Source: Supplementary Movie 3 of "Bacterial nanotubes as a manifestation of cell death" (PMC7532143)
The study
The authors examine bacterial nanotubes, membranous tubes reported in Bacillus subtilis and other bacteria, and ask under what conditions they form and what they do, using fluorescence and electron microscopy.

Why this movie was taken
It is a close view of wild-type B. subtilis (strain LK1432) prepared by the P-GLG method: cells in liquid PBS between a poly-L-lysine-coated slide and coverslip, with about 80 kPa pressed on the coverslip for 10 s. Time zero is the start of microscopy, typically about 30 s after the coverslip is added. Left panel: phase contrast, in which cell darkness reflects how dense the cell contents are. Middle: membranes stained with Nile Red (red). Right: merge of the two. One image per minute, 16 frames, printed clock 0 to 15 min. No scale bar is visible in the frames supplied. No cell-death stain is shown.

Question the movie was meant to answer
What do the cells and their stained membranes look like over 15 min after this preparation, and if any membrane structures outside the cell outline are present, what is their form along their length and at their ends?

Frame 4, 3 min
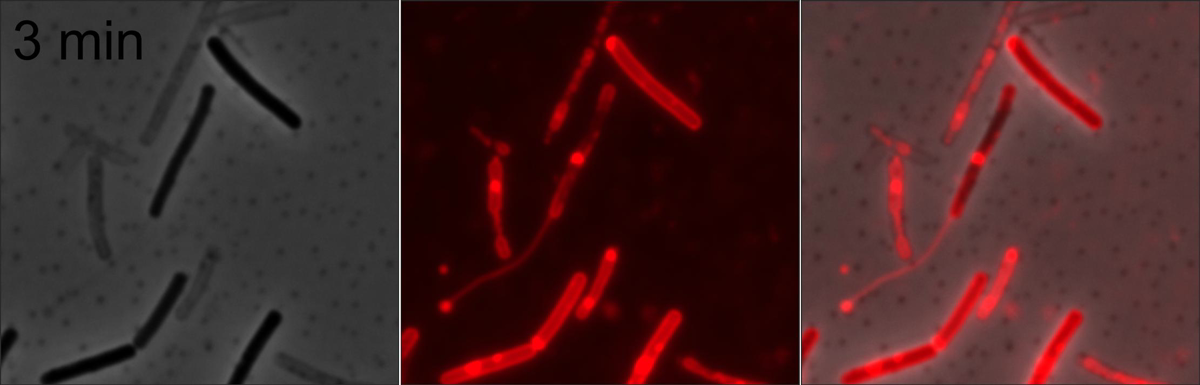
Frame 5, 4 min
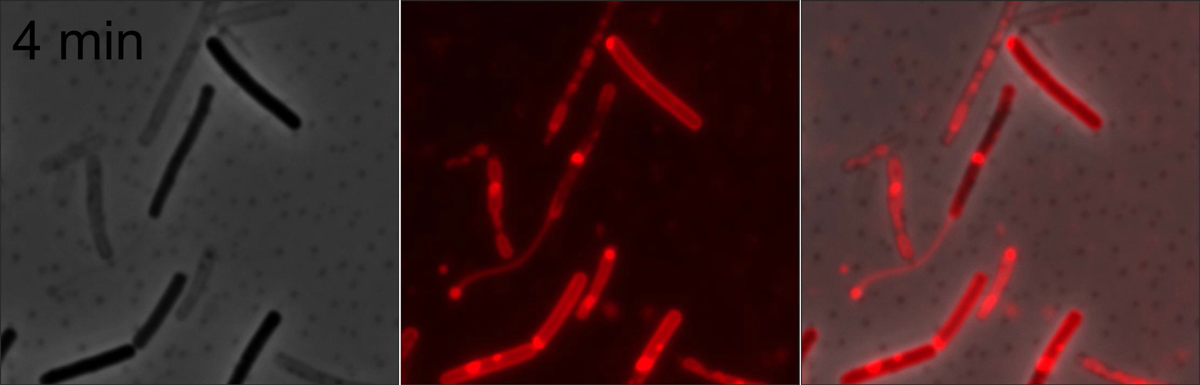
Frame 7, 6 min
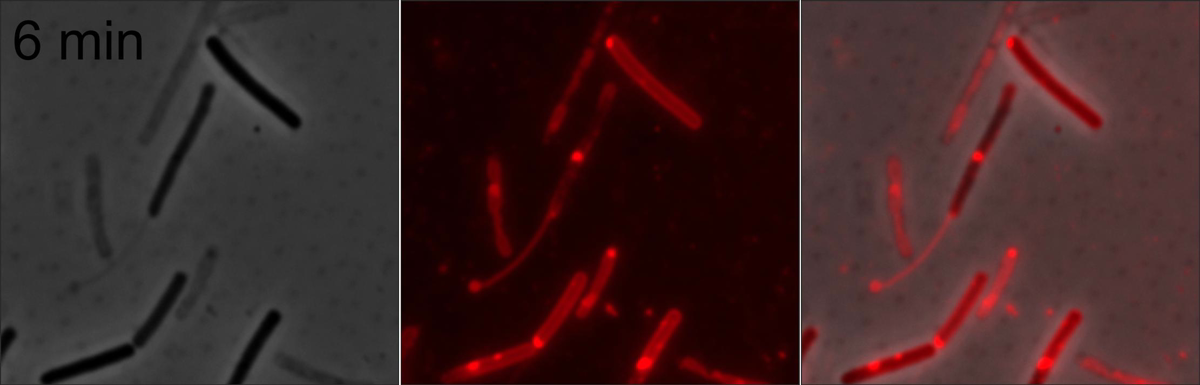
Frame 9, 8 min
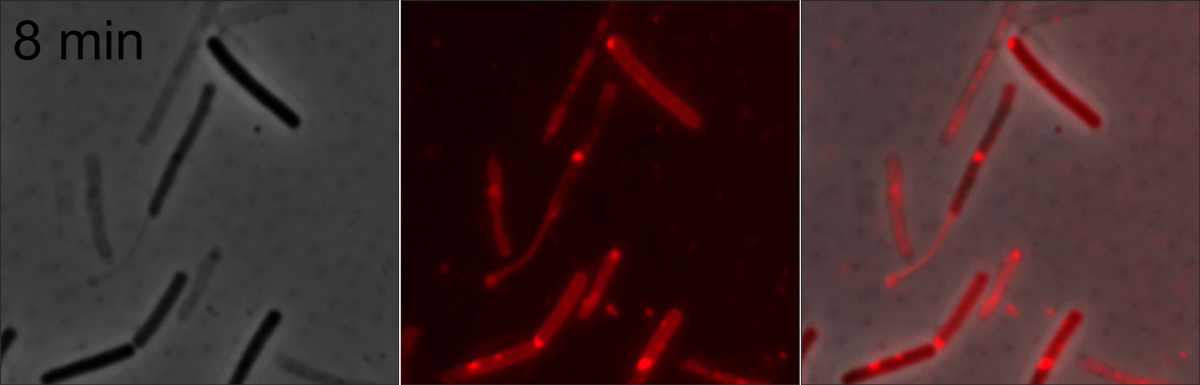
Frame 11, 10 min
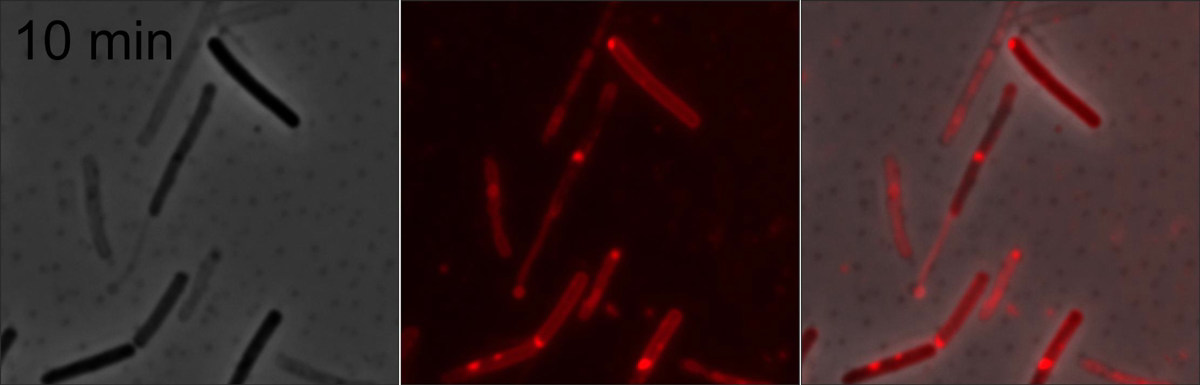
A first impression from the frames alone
Tube shortens to about half its length yet keeps its stain per unit length, so it may thicken rather than drain. Frames: the tube goes from slightly over one rod length at 3 min to about half a rod at 15 min. Its Nile Red signal per length stays steady while other membranes fade by about half or more. Neither bulb nor parent envelope brightens. Inference: after correcting for bleaching, much of the tube's lipid is kept and the tube widens, as a tube of roughly fixed area would when axial tension or internal pressure changes. Nanotubes are usually described as fixed conduits, so a shortening, widening tube would be a different kind of object. Better focus, late dye uptake or unequal bleaching could mimic this.

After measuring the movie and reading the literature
Dying cell's membrane tube shortens, keeping its brightness
One thin membrane tube pushed out by a dying Bacillus cell shrinks to under half its length in 12 minutes while each remaining stretch stays about as bright as before, although most other stained membranes fade by about half; whether the tube thickens, crumples or is simply drawn back in is untested.

Dying Bacillus subtilis cells push membrane tubes through weak points in their wall. Here one rod, slowly losing its contents, has a polar tube with a bulb at the tip. The first reader said it shortens by about half, keeps its stain per unit length, and so may thicken.

The claim of thickening cannot be tested here. It needs a diameter, and the tube is below resolution; it also needs a sound bleach correction, and the best internal test of that came out mostly against it.

The observation itself holds, for 1 of 1 tube. Traced from pole to bulb, it shrinks at every step from 144 to 66 pixels in 12 minutes, fast then slow. Nile Red per unit length stays within 0.89-1.06 of its start at any integration width. Most cells, ghosts and the tube's own bulb fall to 0.32-0.55, though the two faintest ghosts keep about two thirds. Drift is small, and a compact bulb argues against tilt.

Uncorrected, total tube signal falls in step with length, as for a constant-diameter tube being drawn back. Only after correction does it look conserved. Over all frames, 3 of 5 references give the fixed-area exponent near 1 and two give 0.6-0.7. Over frames 8-16 four of five fall to 0.15-0.63, and over frames 11-16 all lie between 0 and 0.6 with large errors. The evidence for conservation thus comes mainly from early frames, just after an unexplained brightness jump and with saturated cells. Dye exchange with the medium could keep the tube bright, and fine folding would mimic widening. Tube width in the image rises slightly (p=0.04) and its phase contrast increases, but focus shifts.

Strong shortening repeats in 0 of 2 other movies: Movie 2's one traceable tube shortens by at most 15%, and Movie 1 cannot be tracked. It does appear in the paper. Supplementary Fig. 7a shows one tube extending and then shortening, and Fig. 7b shows bleach-corrected tube signal (5 cells) staying near flat or dipping slightly. The passages read do not comment on shortening; they use these data to argue that tubes consume existing membrane and cite Movie 3 only for terminal structures. Supplementary Fig. 15 was not opened.

I accept the shortening as real and already visible, unremarked, in the source. Retention of much of the membrane in the shaft (about 45%) and simple retraction (about 40%) are close to even; true widening is about 22%. What is new is one per-length measurement. Unsaturated raw stacks with a protein label, and early and late cryo-EM diameters, would decide.

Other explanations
1. Constant-diameter tube drawn back into the parent, its dye not fading or being refilled from free Nile Red. For: uncorrected total falls in proportion to length; late-window exponents are low. Against: the attached bulb fades to 0.43. The parent not brightening is a weak test: tube signal lost (about 29,000) is about a tenth of the parent's 267,000. About 40%, roughly equal to the retention reading.

2. Area kept, but slack tube folds or coils below resolution. For: slight FWHM rise (p=0.04). Against: path looks smooth. Cannot be separated from widening; about 23% (within the 45%).

3. Tilt out of plane (about 63 degrees needed). Against: bulb stays compact, 9.7 to 9.3 px. About 5%.

4. Focus or display change altering intensity. Focus does shift and brightness jumps at frame 3. It cannot explain the shortening; as the main cause of the steady density about 7%.

5. Bulb emptying into the shaft. The bulb fade resembles that of unconnected cells, so it is not needed; about 3%.

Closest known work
Nearest, opened: PMC7532143 (source). Same strain, preparation and dye; Supplementary Fig. 7a,b shows one shortening tube and near-constant corrected tube signal over 2 min. Left as new: only the per-length measurement on 1 tube over 12 min. Widening is not shown in either.

PMC7666715 (opened; only abstract and references returned): tube radius is set by a balance of tension and bending; no shrinking bacterial tube found.

PMC3721248 (opened by keyword): flexible 'dynamic' outer-membrane tubes in Myxococcus, a different membrane; no length-versus-brightness measurement in the passages returned.

Not opened, search abstract only: PMC4956757 (tube intensity used to infer diameter in artificial vesicles), PMC11900186 (tension drives bulging of retraction fibres), PMC7176660 (B. subtilis nanotubes extruding and penetrating).

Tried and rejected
Tilt: disfavoured by stable bulb width. Drift: <4 px. Repeated or spliced frames: none apparent. Tube FWHM as diameter: rejected, below resolution. Saturated cells as the only bleach reference: rejected; bulb and ghosts added. Septal-spot focus fit: failed before about frame 8. Phase-contrast rise as proof of thickening: rejected, focus moves. First exponent script crashed, rerun. Movie 2 traces at 140 and 160 s broke and were discarded. My first draft put retention at 55% and widening at 30%; lowered after giving the frames 8-16 fits their due.

